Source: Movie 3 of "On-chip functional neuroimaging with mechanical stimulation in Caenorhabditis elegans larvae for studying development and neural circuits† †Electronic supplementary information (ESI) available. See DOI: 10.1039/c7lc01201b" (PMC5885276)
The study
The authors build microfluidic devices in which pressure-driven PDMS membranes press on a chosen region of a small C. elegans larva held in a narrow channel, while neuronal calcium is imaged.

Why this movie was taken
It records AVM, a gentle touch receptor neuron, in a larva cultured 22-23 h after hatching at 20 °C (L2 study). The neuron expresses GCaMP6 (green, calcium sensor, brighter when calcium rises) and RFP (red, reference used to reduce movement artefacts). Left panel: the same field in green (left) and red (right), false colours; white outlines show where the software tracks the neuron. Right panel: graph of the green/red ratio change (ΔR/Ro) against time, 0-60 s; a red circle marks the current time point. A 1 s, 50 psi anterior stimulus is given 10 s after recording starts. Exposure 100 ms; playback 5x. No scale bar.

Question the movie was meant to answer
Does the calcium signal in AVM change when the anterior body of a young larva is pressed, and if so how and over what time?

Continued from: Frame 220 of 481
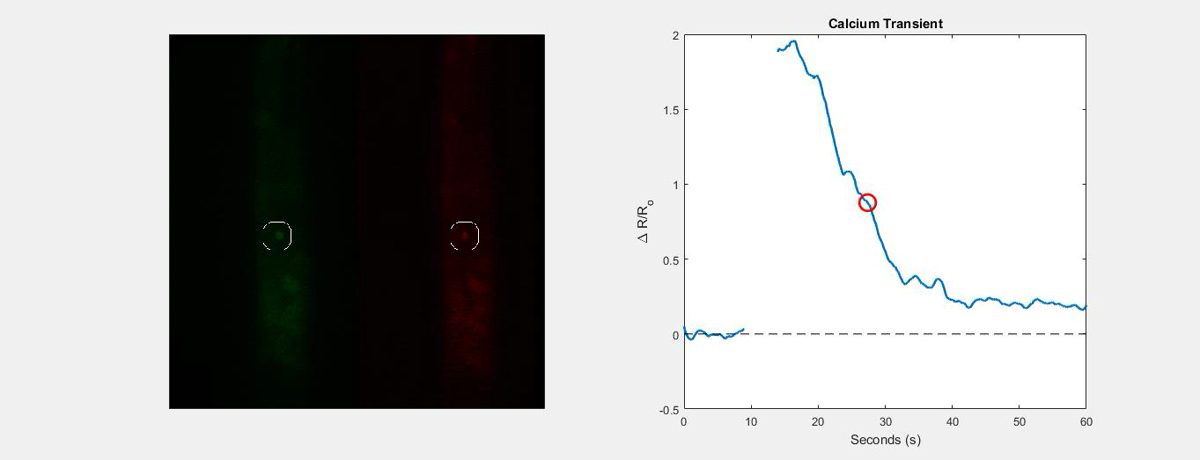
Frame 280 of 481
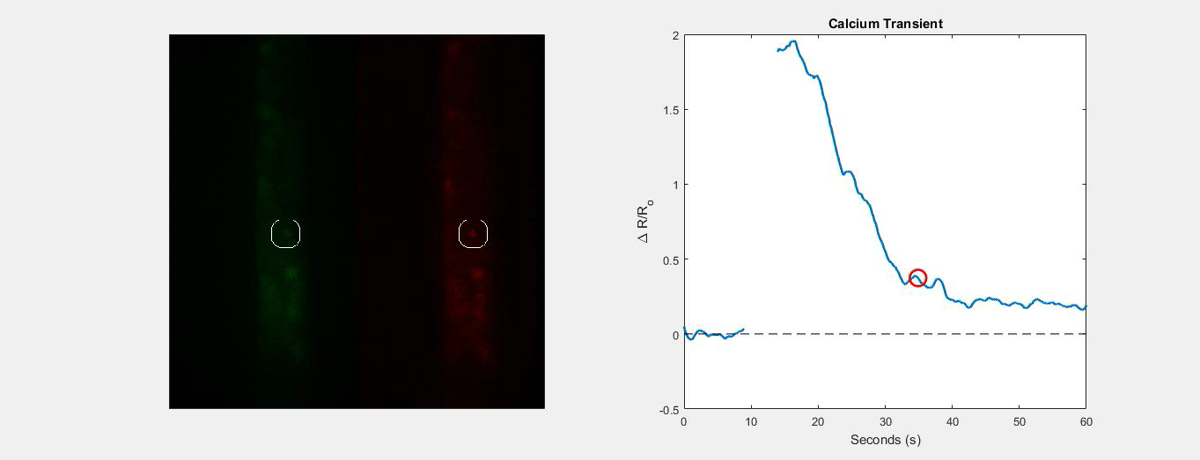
AVM has now cleared about four-fifths of its calcium rise, some 22 s after the body was released. Its GCaMP6/RFP ratio falls from 0.88 at 27.4 s to about 0.34 near 33 s, and GCaMP6 at the soma fades toward the surrounding tissue while RFP keeps its brightness. The drop slows in absolute terms, but its proportional rate stays similar, with a time constant of about 6 s, close to that of the steep fall before 23.6 s. That is what removal by pumps and exchangers would produce if it scaled with the remaining calcium and little new calcium entered. The soma barely moves during this fall, so motion is unlikely to explain it.

The ratio then rises to 0.39 by 34.5 s and slips to 0.37, a ripple no larger than those at rest, so it is not evidence of renewed activation. The soma shifts sideways after about 34 s, probably another slight roll, which could contribute. The same roll brings the spindle-shaped body beside AVM back into focus, now clear in RFP but only faint in GCaMP6. It was nearly as bright in both channels at 20 s, so its calcium, too, has probably fallen.

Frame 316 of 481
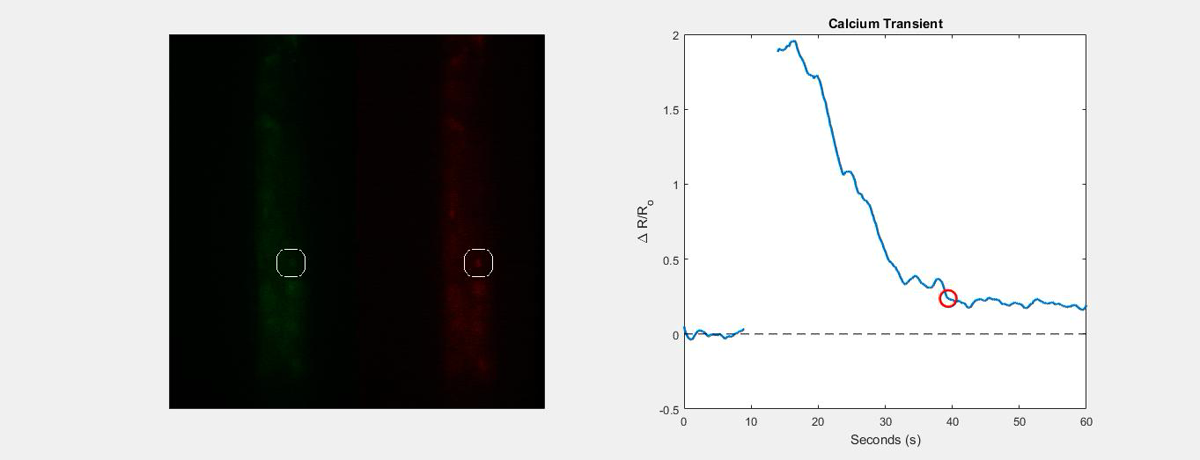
AVM is in the slow tail of recovery, with nearly nine-tenths of its calcium rise cleared about 27 s after the body was released. Its GCaMP6/RFP ratio goes from 0.37 at 34.9 s to 0.31 near 36.5 s, back to 0.37 near 38 s, then to about 0.24 by 39.4 s, and GCaMP6 at the soma is again barely above the tissue. The brief rise is within resting ripple, so it is not a second response.

My 6 s clearance toward zero was too simple, since it predicts about 0.1 by now. Pumps and exchangers may be slowing as calcium falls, or meeting a small residual influx. RFP at the soma is about as bright as before the press, so bleaching of the reference is not what holds the ratio up.

Meanwhile the soma and the spindle-shaped body beside it slide toward the gut together by more than half a body width, fast until about 37 s and then slowly, closing most of the gap to the nearest gut granule. This suggests local shortening, probably muscular. It produces no large calcium response in AVM, and the second body stays faint in GCaMP6, although focus changes could affect the small wiggles.

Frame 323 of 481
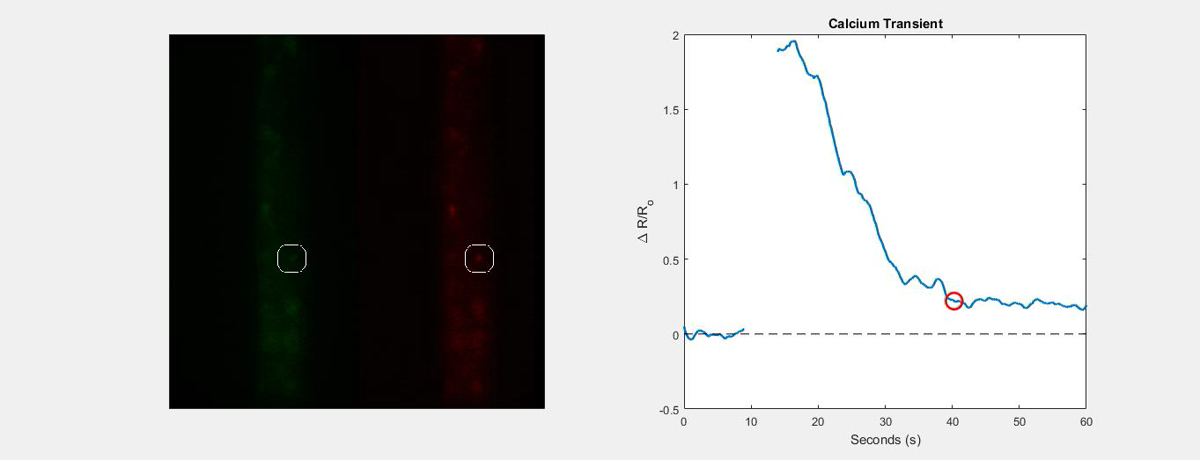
AVM's calcium barely changes between 39.4 and 40.25 s. The GCaMP6/RFP ratio eases from about 0.24 to 0.22, within resting ripple, leaving nearly nine-tenths of the rise cleared. Removal by pumps and exchangers is now probably almost matched by a small influx, or an optical offset such as a different focus or tissue background is holding the ratio above zero. One second cannot separate these.

The tissue around AVM is meanwhile lengthening. The gut granules slide away from AVM throughout, while the soma first drifts slightly the same way, then turns back from about 39.75 s together with the spindle-shaped body beside it. The gap between soma and nearest gut granule roughly doubles, reversing the earlier approach, which fits relaxation of a local muscular shortening, though gut movement inside the body could contribute. AVM's ratio does not rise with this strain. Internal stretching of this size and speed therefore does not measurably activate the neuron, perhaps because it hardly indents the skin over its process.

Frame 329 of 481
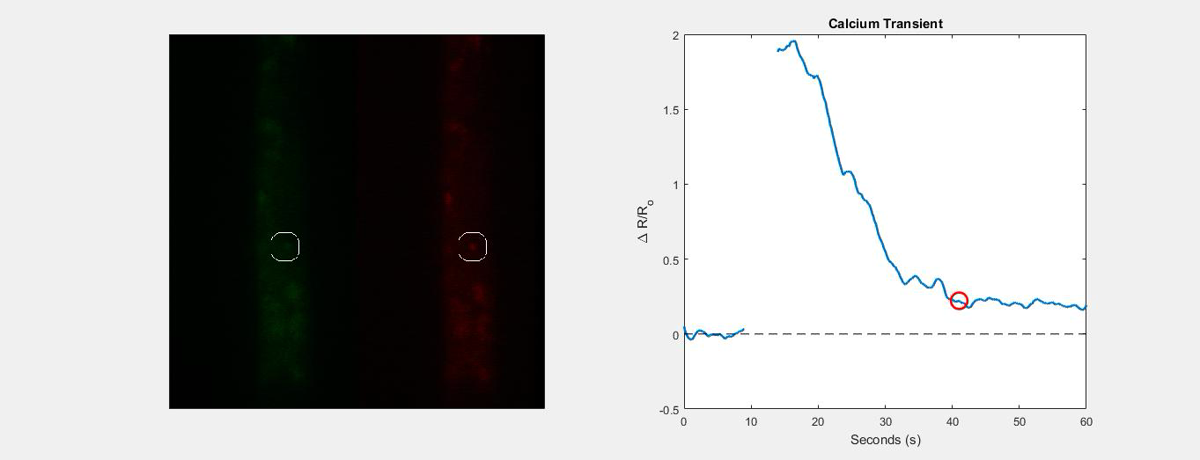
AVM holds its calcium essentially constant from 40.25 to 41 s: its GCaMP6/RFP ratio stays near 0.22. The soma remains compact in RFP and barely distinct in GCaMP6, so the neuron stays quiet with nearly nine-tenths of its rise cleared. The interval is still too short to separate a small residual influx from an optical offset.

The larva meanwhile reverses its gut movement. The soma moves away from the gut first and fastest, over about the first quarter second, then slows; the gut granules stop sliding away and follow it a fraction of a second later. The stretching I described therefore ends early here, as the tissues begin moving together. A muscle contraction passing along the body could pull them in this order, though elastic recoil is also possible. The soma also drifts slightly toward mid-body, perhaps through a small roll. AVM again shows no measurable calcium response, supporting the view that the larva's own gentle movements load its process far less than the membrane did.

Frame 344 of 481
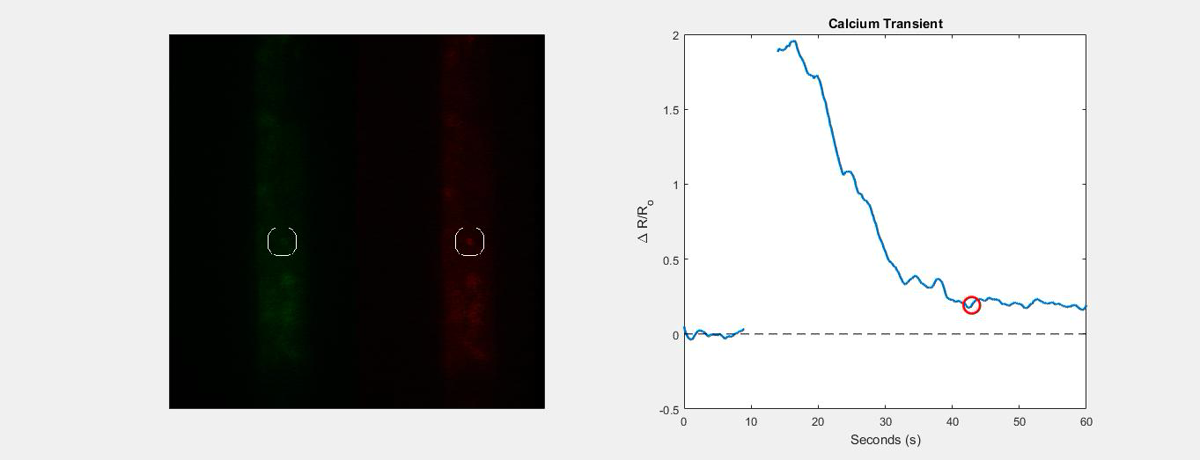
AVM remains near its restored calcium level, about 30 s after the body was released. Its GCaMP6/RFP ratio slips from 0.22 to about 0.18 near 42.5 s and returns to about 0.2, a dip within the resting ripple. GCaMP6 barely distinguishes the soma, while RFP still marks it about as brightly as before the press, so about nine-tenths of the rise remains cleared. A slight, lasting influx balanced by pumps and exchangers could leave this residue. Bleaching of the RFP reference fits poorly, because the soma's RFP has hardly faded.

The movement away from the gut that I described has become a slow creep of the soma. The nearest gut granules travel farther overall, mostly near the end, so their gap from AVM narrows by roughly a sixth. Mild local shortening, probably muscular, or gut movement inside the body could do this; some granules change focus in both channels, so a small roll may contribute. AVM again shows no measurable response.

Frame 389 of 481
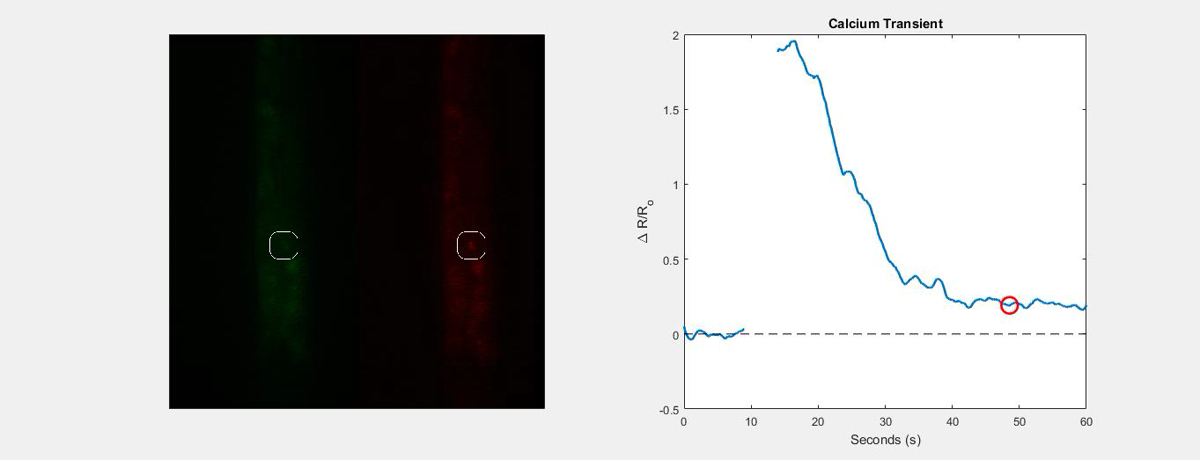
AVM holds its calcium at the same slightly raised level through about 36 s after the body was released. Its GCaMP6/RFP ratio rises from about 0.2 to 0.24 near 46 s and returns to 0.19 by 48.5 s, within resting ripple. Since about 40 s the ratio has stayed near 0.2, so recovery has nearly stalled with about a tenth of the rise left. A small influx balanced by pumps and exchangers would do this, but so would a fixed optical offset if the larva settled at a slightly different depth or roll after the press.

The soma's creep away from the gut has stopped and it drifts slightly back, while the nearest gut granules continue toward it. Their gap closes by about two-fifths, mostly within the first second, and stays closed, suggesting local shortening that is then held, or gut sliding inside the body. AVM's ratio falls back while the gap stays narrow, so neither this strain nor the nearer granule measurably drives its signal.

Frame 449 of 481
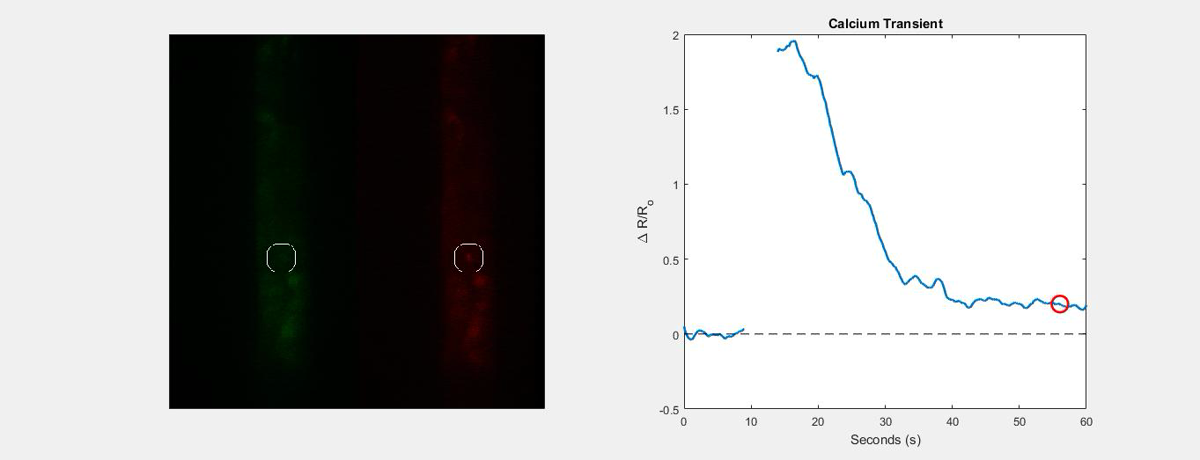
AVM keeps its calcium nearly constant through about 44 s after the body was released, so the slow tail of recovery has become a plateau lasting some 16 s. Its GCaMP6/RFP ratio dips to about 0.17 near 51 s, reaches 0.23 near 52.5 s and returns to 0.2 by 56 s, all within resting ripple. GCaMP6 barely distinguishes the soma, while RFP still marks it.

The soma's slight drift toward the gut continues until about 53.5 s and then stops. The nearest gut granule moves the same way, ending at about the same distance from AVM, so the tissues mostly slide together rather than shorten. The soma then shifts slightly sideways by 56 s as gut granules sharpen in both channels, probably a small roll or depth change.

The ratio hardly responds, which somewhat weakens my suggestion that a particular depth or roll sets the residue. A small calcium influx balanced by pumps and exchangers remains plausible, but an unchanging optical offset is not excluded.

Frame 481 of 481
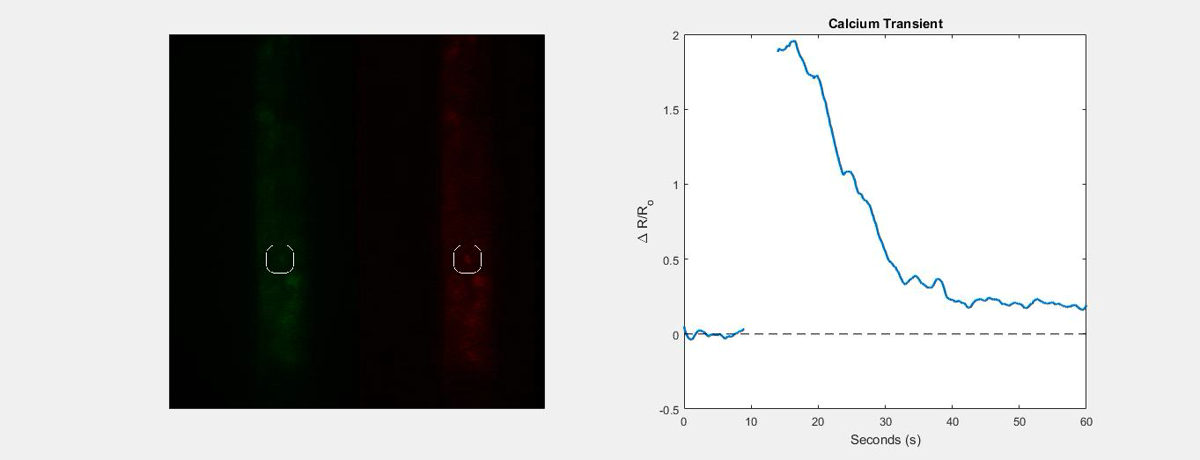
AVM ends the recording quiet, its calcium still slightly above the starting level about 48 s after the body was released. Its GCaMP6/RFP ratio eases from about 0.20 at 56 s to 0.16 near 59.5 s and finishes near 0.18, within resting ripple. The soma and gut granules hardly move, so motion is not hiding a change. About nine-tenths of the rise is cleared. Soma RFP is only a few per cent below its starting level, so bleaching explains little of the rest; a small balanced influx, very slow final removal or a fixed optical offset could.

Overall, this young AVM does appear to respond to anterior pressing. Its ratio rises nearly threefold across the unplotted 9-14 s; the images place about two-thirds of that rise before 12.5 s, during or just after a squeeze that lasted about 1.9 s. It stays high until about 16.5 s, half recovers by about 26 s and nearly levels off by 40 s. A second labelled body beside it, probably another touch neuron, loses GCaMP6 signal over the same period. The larva's later gentle movements evoke no comparable rise. MEC-4/MEC-10 channels are the likely trigger from other work, but one animal and one press cannot test that, nor separate loading from release.

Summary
AVM is a gentle touch neuron whose process runs under the anterior skin. From other work, indentation opens MEC-4/MEC-10 channels there, and depolarization probably admits calcium, which GCaMP6 reports against RFP. In this L2 larva AVM rested until 9 s, its ratio staying within about 0.05 of zero. The stimulus label covers 10.1-11 s, but the body was visibly squeezed, to about three-fifths of its width, from about 10.4 to 12.4 s, so the real load lasted about 1.9 s. AVM lay at the edge of the pinch and was lost to reliable view. A compact spot, later tracked as AVM, reappeared at 12.5 s with about two-thirds of the rise already present, and most of the rest followed by 13.3 s. The ratio was 1.9 at 14 s and peaked near 1.95 at about 16.5 s, almost three times baseline. Calcium then fell, slowly at first and fastest between about 21 and 23.6 s, reaching half-recovery near 26 s and about 0.22 by 40 s. Pumps and exchangers probably did this. The ratio stayed near 0.2 to the end. Later body movements evoked no comparable rise.

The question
Yes: AVM's calcium signal rises strongly with the anterior press and recovers over about 30 s. The movie answers this partly. Frames 1-81 show the quiet baseline, frames 85-99 the squeeze, frames 100-101 its release and the first probable rise, frame 129 the plateau, and frames 167-323 most of the recovery; frame 481 shows the remaining tenth. The moment of onset is unknown, because the ratio is missing from 9 to 14 s and the soma is blurred or ambiguous during the squeeze. Much of the rise had occurred within a quarter second of release, so loading probably contributed, but release may have added to it. In the study's ALM recording, where the trace is unbroken, the ratio climbs as soon as the press begins. One animal and one press, without an unpressed or touch-insensitive control, cannot establish reliability or mechanism; in adults, AVM in *mec-4* mutants responds negligibly to gentle pressing (PMC5575793).

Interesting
1. AVM's signal stays high about 4 s after the body is released, then its fall speeds up, whereas the study's ALM recording, at lower pressure, falls back within about 3 s of its peak. Prolonged calcium entry, store release, GCaMP6 near saturation or the stronger, longer squeeze could explain this. The shape is clear, the cause uncertain. Lower-affinity sensors, calcium channel (*egl-19*) or store-release (*unc-68*) mutants, and presses whose real duration is read from body width could separate these.

2. A second RFP-marked, spindle-shaped body beside AVM loses GCaMP6 relative to RFP, from about 0.85 near 20 s to 0.4 near 36 s, while gut tissue stays flat. It is probably another touch neuron, perhaps ALM, responding to the same press, but could be part of AVM's process. Confidence is moderate, since focus on it changes. Recording both cells in a volume would settle it.

3. The ratio stalls near 0.2 for the last 20 s. Soma RFP faded only a few per cent, so bleaching explains little of it; a small balanced influx, very slow clearance or an optical offset remain. Mock presses and a calcium-insensitive GFP would test these.

4. The larva's own shortening, stretching and rolling evoke no comparable rise, even when the gap from AVM to the gut doubles within about a second. AVM may detect skin indentation far better than internal strain, or may be adapted after the press. In crawling adults, touch neurons do report surface forces (PMC13518797), so smooth sliding in a channel may simply load the skin too little. Confidence is moderate to low. Graded presses, and recording muscle and AVM together before stimulation, would help.

